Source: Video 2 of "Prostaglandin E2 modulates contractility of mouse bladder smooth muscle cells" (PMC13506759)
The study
The authors image calcium in acute detrusor (bladder muscle) slices from adult female NMRI mice, with urothelium removed, and test PGE2 alone or with the cholinergic drug carbachol.

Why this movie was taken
It appears to show one slice before and during PGE2. The tissue is loaded with Calbryte 520 AM (greyscale, brighter when calcium rises; not calibrated) and perfused with physiological salt solution at 37 °C. Single-panel confocal view. The first frame has no drug label; the last is labelled "PGE2". The dose is not printed; the main experiments used 50 µM after 5 min of baseline. Carbachol is not labelled in either frame. The printed clock runs from 0 to 9 min 59.9 s; acquisition was 1.90 Hz, and the file seems to repeat frames. Scale bar 151.4 µm.

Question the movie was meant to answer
Does the calcium signal in the muscle cells, or the position and shape of the tissue, differ before and during PGE2, and if so where?

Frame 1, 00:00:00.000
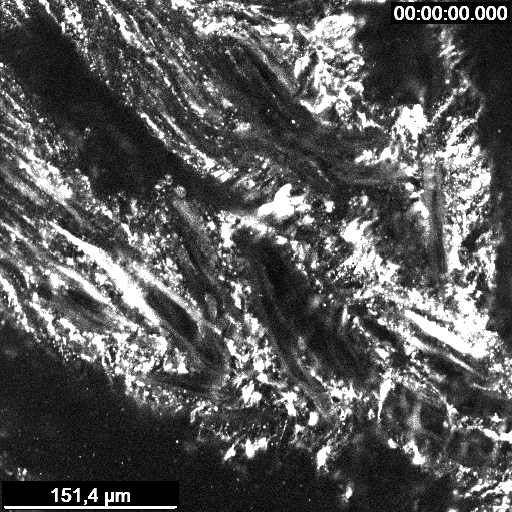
This slice of detrusor, the muscle wall that empties the bladder, contains smooth muscle bundles separated by connective tissue, with nerve endings and interstitial cells that cannot be told apart here. Detrusor cells normally fire spontaneously: action potentials open L-type calcium channels, internal stores can add calcium, and calcium-calmodulin activates myosin light-chain kinase, so the cells shorten and pull on the matrix and neighbouring bundles. PGE2, made in the bladder wall and urothelium, can act through EP1 and EP3 receptors to promote contraction, or through EP2 and EP4, which raise cAMP and tend to relax muscle. With the urothelium removed, the experiment asks what PGE2 does to the muscle layer itself.

No drug is labelled yet, so this is the baseline. Long, roughly parallel strands mark the muscle bundles, separated by dye-poor gaps; some elongated profiles are very bright while neighbouring ones stay dim. Calbryte brightness reflects dye loading and focus as well as calcium, so the bright profiles may be active cells, or calcium-overloaded cells injured by slicing. The intense granular material around the bundles is probably dye trapped in debris, matrix or damaged cells. A single frame cannot show whether any cell is firing or the tissue is contracting; it sets the reference for both.

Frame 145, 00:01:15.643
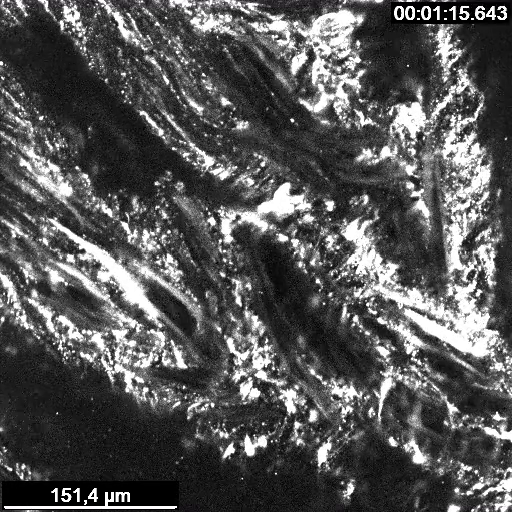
The muscle is spontaneously active during its unlabelled baseline. In 75 s at least ten brief calcium flashes each light one elongated strand and fade within a few seconds, most of them within one or two: two in the lower-left bundle at 0:14 and 0:16, then three separated strands in turn at 0:35-0:37 (along the right-hand vertical strand, in the dim strand just left of the central bundle, and low in the slice), a long upper-bundle strand at 0:47, and two strands at once at 0:55. Flashes this fast, smooth and confined to one strand are probably action potentials opening L-type channels. In similar mouse detrusor slices many cells also oscillate before any drug is given (PMC7021722).

No calcium rise spreads across the tissue, and no strand clearly shortens. The lower-left bundle and the upper granular tissue do creep steadily by about 2-4 µm, which fits settling better than contraction.

The very bright elongated profiles stay bright in every view. That persistence favours dense dye loading or calcium overload in injured cells over repeated firing, although near-saturated signal could hide further rises.

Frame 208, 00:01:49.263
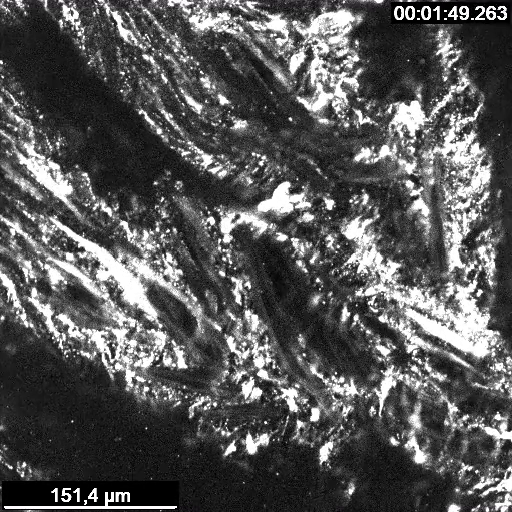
Cells keep firing through another 34 s of unlabelled baseline, and now the central bundle takes part. At 1:20 a strand along its near edge brightens over about 140 µm, the length of a whole muscle cell or a few coupled ones, and is dim again a second later. At 1:42 a parallel strand in the same bundle does the same and fades over 3-4 s. An upper-bundle strand flashes at 1:36, and one along the upper edge of the lower-left bundle at 1:23 and 1:48. Neighbours do not follow, so coupling between these cells looks weak or is below detection.

Another change is slower. In the dim upper bundle, near its junction with the granular tissue, a thin, beaded profile becomes distinct and then persists; it could be a cell edge, a nerve fibre or an interstitial cell. Granular texture changes across the slice at the same time, fastest near 1:32, so the tissue is probably shifting through the focal plane rather than signalling.

These two time courses separate cleanly: firing comes and goes within seconds in one strand, whereas focus changes last and affect many structures.

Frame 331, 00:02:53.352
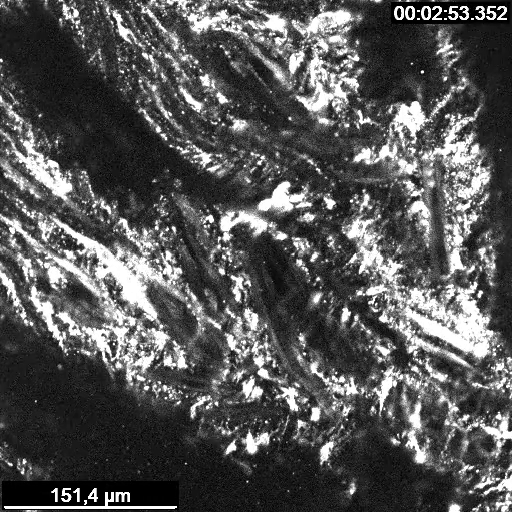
The muscle stays spontaneously active through another minute of baseline, with no calcium rise recruiting the tissue. A long upper-bundle strand flashes at 2:06, a short lower-left profile at 2:09, and the dim strand just left of the central bundle at 2:25, when its brightness nearly doubles, followed by weaker flashes about 5 and 8 s later. A cell firing in a short cluster like this is probably close to its action-potential threshold.

The slice also moves slightly. As the interval opens, the lower end of the right-hand vertical strand is drawn up by about 1.4 µm and returns within about 3 s, fast enough to be a small contraction somewhere along it. No strand visibly shortens.

Small bright spots emerge near the upper end of that strand over tens of seconds and remain, while the rest stays dim. Dye gathering in organelles is possible, but profiles in the upper bundle and near the lower-right tissue also sharpen, so slow focal drift is the simpler explanation. The baseline therefore has both brief firing and slow optical drift.

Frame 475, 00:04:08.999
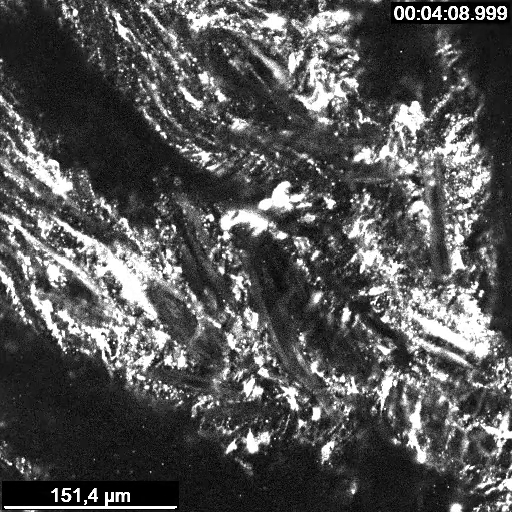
Firing continues in many parts of the muscle at just over four minutes, with no drug labelled. The dim strand left of the central bundle is the most regular: it flashes at 2:56, 3:14, 3:27 and 4:07, rising by up to about 80% and fading within about 2 s. Strands in the lower-left bundle (3:02), the upper bundle (3:21, 3:28), the right-hand tissue (3:45) and low in the slice (3:47) fire at their own times. Such scattered, independent timing suggests separate spontaneous cells rather than a wave. At 2:56 the right-hand vertical strand also moves bodily by about 1.6 µm and comes back within seconds; both ends shift the same way, so something else is pulling it.

The slow changes now include the very bright profiles. In the lower-left bundle one long bright strand thins and breaks into granules, and the bright profile near the lower-right tissue narrows at its upper end, while both keep bright cores. A calcium fall should not replace a smooth strand with granules, so these cells are more likely sliding partly out of focus. A similar gradual loss under PGE2 would not by itself show relaxation.

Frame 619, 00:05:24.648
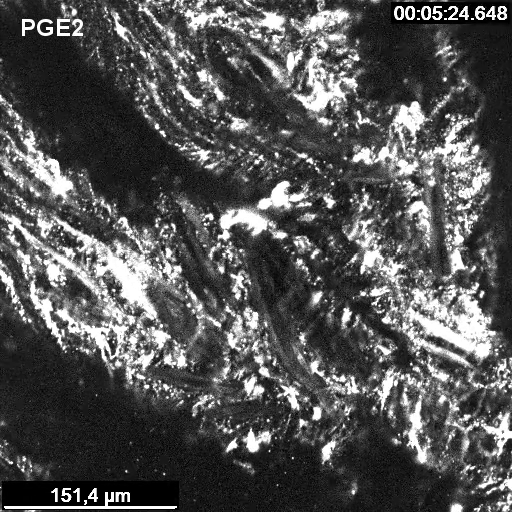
PGE2 is labelled from 5:00, and in its first 24 s the muscle goes on firing much as before. Just before the label, the dim strand left of the central bundle flashes at 4:31 and just before 5:00, strands in the lower-right and lower-left tissue at 4:32-4:33, and the right-hand vertical strand at 4:53. After it, the upper part of that vertical strand and a strand at the outer lower-left flash together at 5:14, again for only a second or two. No rise spreads from cell to cell or stays up, and no strand clearly shortens.

At about 5:16 the texture of the whole slice steps: granules in the right-hand tissue rearrange and the bright lower-left strand looks thinner. Because probable debris changes along with cells, the slice is probably shifting in depth. Similar steps occurred at baseline, near 1:32, 2:21 and 3:56, so this one need not be a drug effect or a disturbance from switching solutions.

The label gives no arrival time at the cells, so it is too early to call PGE2 ineffective.

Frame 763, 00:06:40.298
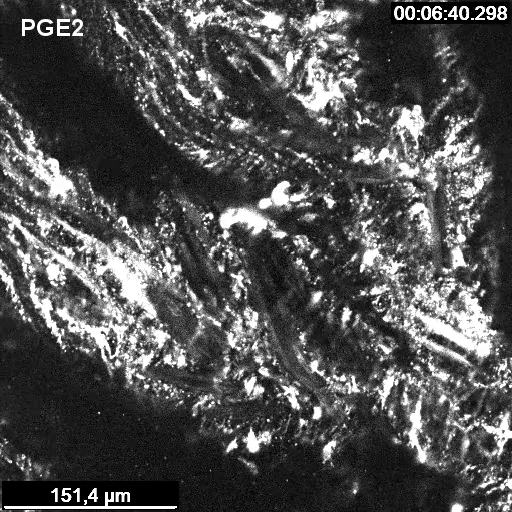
Under PGE2, the right-hand vertical strand shows calcium rise and contraction together. At 5:29 its inner strip brightens along its length, the signal fades over several seconds, and its lower end is drawn in by about 1.7 µm and released. At 5:55 the same strip brightens much more, by about 75% within three seconds. The lower end is still in place in the first bright view, then starts moving about a second later and travels about 5 µm by 6:06. The visible strand shortens by roughly a third and granules crowd around its upper end. Calcium leading movement is what calcium-calmodulin activation of myosin predicts. Compression of the dye probably adds to the later brightness, but not to the rise that precedes it. By 6:40 the signal has mostly fallen and the strand has partly relengthened, as in slow relaxation.

Other cells fire briefly and alone: the strand left of the central bundle at 5:38, and a strand along the lower central bundle for a single view at 6:02, with no visible movement of its own.

This is the first contraction of such size here, so PGE2 may have promoted it through EP1/EP3. One strand cannot exclude a spontaneous event.

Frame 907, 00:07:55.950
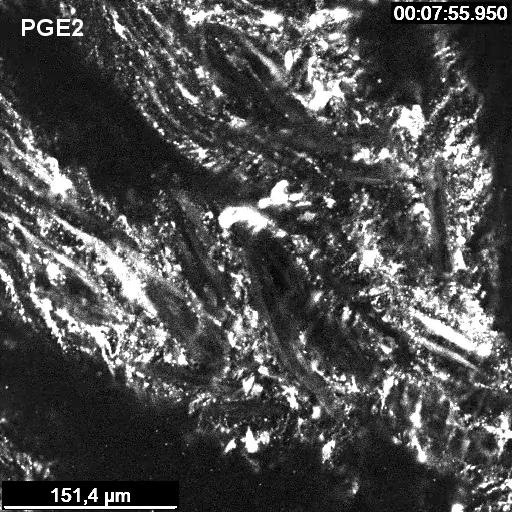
The right-hand vertical strand relaxes: its calcium signal settles near the level before the contraction by about 7:15, its lower end moves back to within about 1 µm of where it began, and its dark length reopens as the granules thin out. Signal and length recovering together support true relaxation, as calcium is pumped out and myosin is dephosphorylated, although slow focal drift elsewhere continues.

The rest of the muscle is not silent. A lower-left strand flashes at 6:46, the strand along the upper edge of that bundle flickers several times between 7:07 and 7:14, a short lower-left profile brightens at 7:34, and part of the upper bundle at 7:49. Each rise is local and gone within seconds, and none visibly shortens its strand. The strand left of the central bundle gives only a weak flash near 7:29.

Smooth, dim profiles replace granules in the lower-left and upper bundles, where nothing contracted, so the slice is also shifting in depth.

Two and a half minutes into labelled PGE2, the muscle fires as scattered cells, with no sustained calcium rise and no further strong contraction.

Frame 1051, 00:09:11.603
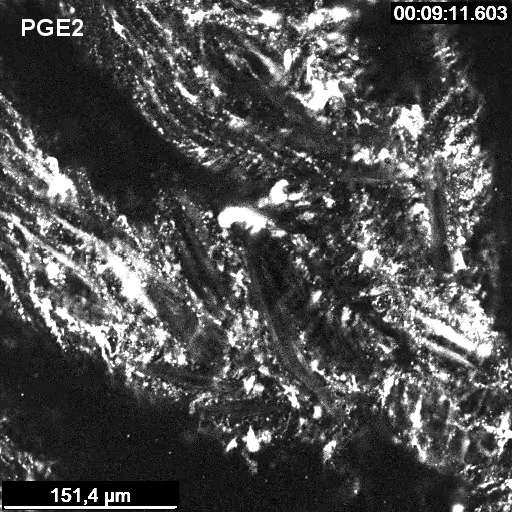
The muscle fires conspicuously in its third and fourth minutes of labelled PGE2, and some of the same cells that fired without drug fire again. At 8:18 the strand along the near edge of the central bundle flashes as it did at 1:20, and at 8:58 its parallel neighbour repeats its flash of 1:42. In each pair the place and extent match, so these cells were active before PGE2. Their later flashes contrast more strongly with their surroundings, but uncalibrated dye and a shifting focus prevent reading that as more calcium. The strongest flash is new: at 8:26 a roughly 70 µm strand at the inner end of the upper bundle more than triples in brightness and is dim a second later. The upper right-hand strand also flashes at 7:59, and the lower end below it is drawn in by about 1 µm for a second or two.

No flash recruits a bundle, and the right-hand strand does not repeat its large contraction.

At about 8:28 the texture of the whole slice steps again, as it did at baseline, and the bright lower-left profiles look more granular. Focus again explains this better than falling calcium. PGE2 may be acting on excitability, but reactivated spontaneous cells do not show that it is.

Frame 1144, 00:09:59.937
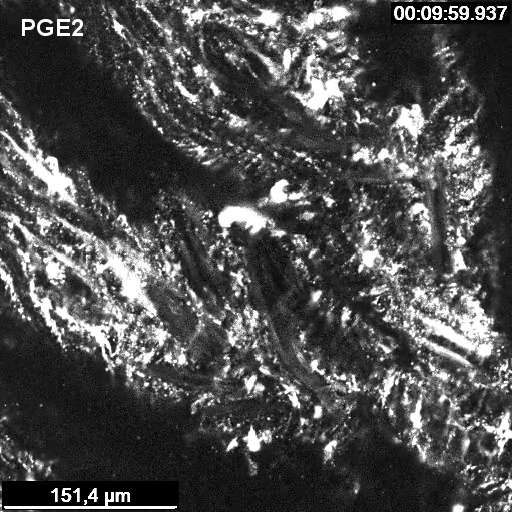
In the last 48 s the muscle continues to fire in scattered places under PGE2. The strand left of the central bundle flashes at 9:16, the strand at the inner end of the upper bundle fires again, less brightly, at 9:19, and at 9:45 a long, pale strand in the upper bundle lights together with one beside it for a single view, possibly coupled cells or one stimulus reaching both.

One strand behaves differently. Along the upper edge of the lower-left bundle, calcium probably rises at 9:38, holds for about 7 s, falls back, rises again near 9:48, falls and rises once more at 9:53, staying partly up as the movie ends. This stepping up and down, while the tissue just below it stays steady, favours calcium over drift. Longer plateaus like these could reflect bursts of action potentials or repeated store release. The same strand also flashed at baseline, though in shorter peaks.

No sustained rise spreads through the tissue and no strand visibly shortens. EP1/EP3 signalling could lengthen activity in one cell, but one strand cannot show it.

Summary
Detrusor cells empty the bladder when action potentials open L-type calcium channels, with possible release from stores; calcium-calmodulin then activates myosin, and the cells shorten against the matrix. PGE2 may promote this through EP1/EP3 or restrain it through EP2/EP4.

This muscle was active from the start. Before the label, single strands in every part of the slice flashed and mostly faded within one or two seconds, at unrelated times. PGE2 was labelled from 5:00, and such firing continued to the end. The clearest event came under PGE2: the right-hand vertical strand brightened at 5:29 with a small pull, then at 5:55 brightened strongly and about a second later began to shorten, by roughly a third, before relaxing over more than a minute. Calcium never rose across the tissue or stayed high. Slow creep and stepwise changes in focus ran through both periods.

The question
Calcium: brief flashes occurred both before and during PGE2 and were not clearly more frequent afterwards (about 58 detected before and 47 after; at a stricter threshold 31 and 17). Dimming of the dye and focus changes could hide some. The same two central strands fired at 1:20 and 1:42, and again at 8:18 and 8:58. What differs is local: the larger, longer rise in the right-hand strand, and stepwise plateaus along the upper edge of the lower-left bundle from 9:38.

Position and shape: only the right-hand strand clearly contracted, once strongly. Small pulls of 1-2 µm were also seen at baseline. The outer gap between the upper and lower-left bundles widened mostly before the label, and the lower-left bundle crept about 6 µm before it but only about 2 µm after. One slice, with no vehicle or washout, cannot establish that PGE2 caused these events. In pig detrusor strips PGE2 raised tension without reaching a peak within the 20-minute recording (PMC7344237), so five minutes may also be short.

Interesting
First, in the right-hand strand calcium rises before movement, which supports excitation-contraction coupling in visible cells; moderate to high confidence for the order, low for a PGE2 cause. A calcium-insensitive co-dye, a vehicle switch, an L-type blocker and a myosin inhibitor would test it. Receptor tests should include FP as well as EP1 and EP3, because PGE2 contracted pig bladder mainly through FP (PMC7344237).

Second, many cells flash without visible shortening, and some repeat across the drug switch. In similar slices some spontaneously active cells were unaffected by carbachol, and calcium rises did not always produce contraction (PMC7021722). Following each cell at full rate in several slices would show whether PGE2 recruits silent cells or only changes active ones; moderate confidence that recruitment is limited here.

Third, a curved, compact body above the central bundle becomes smoother and more continuously bright, mostly before PGE2. It could be an injured cell accumulating calcium or dye, a rounded interstitial or immune cell, or material entering focus; low confidence in its identity. A membrane-impermeant death dye, cell-type markers and untreated time controls would distinguish these.

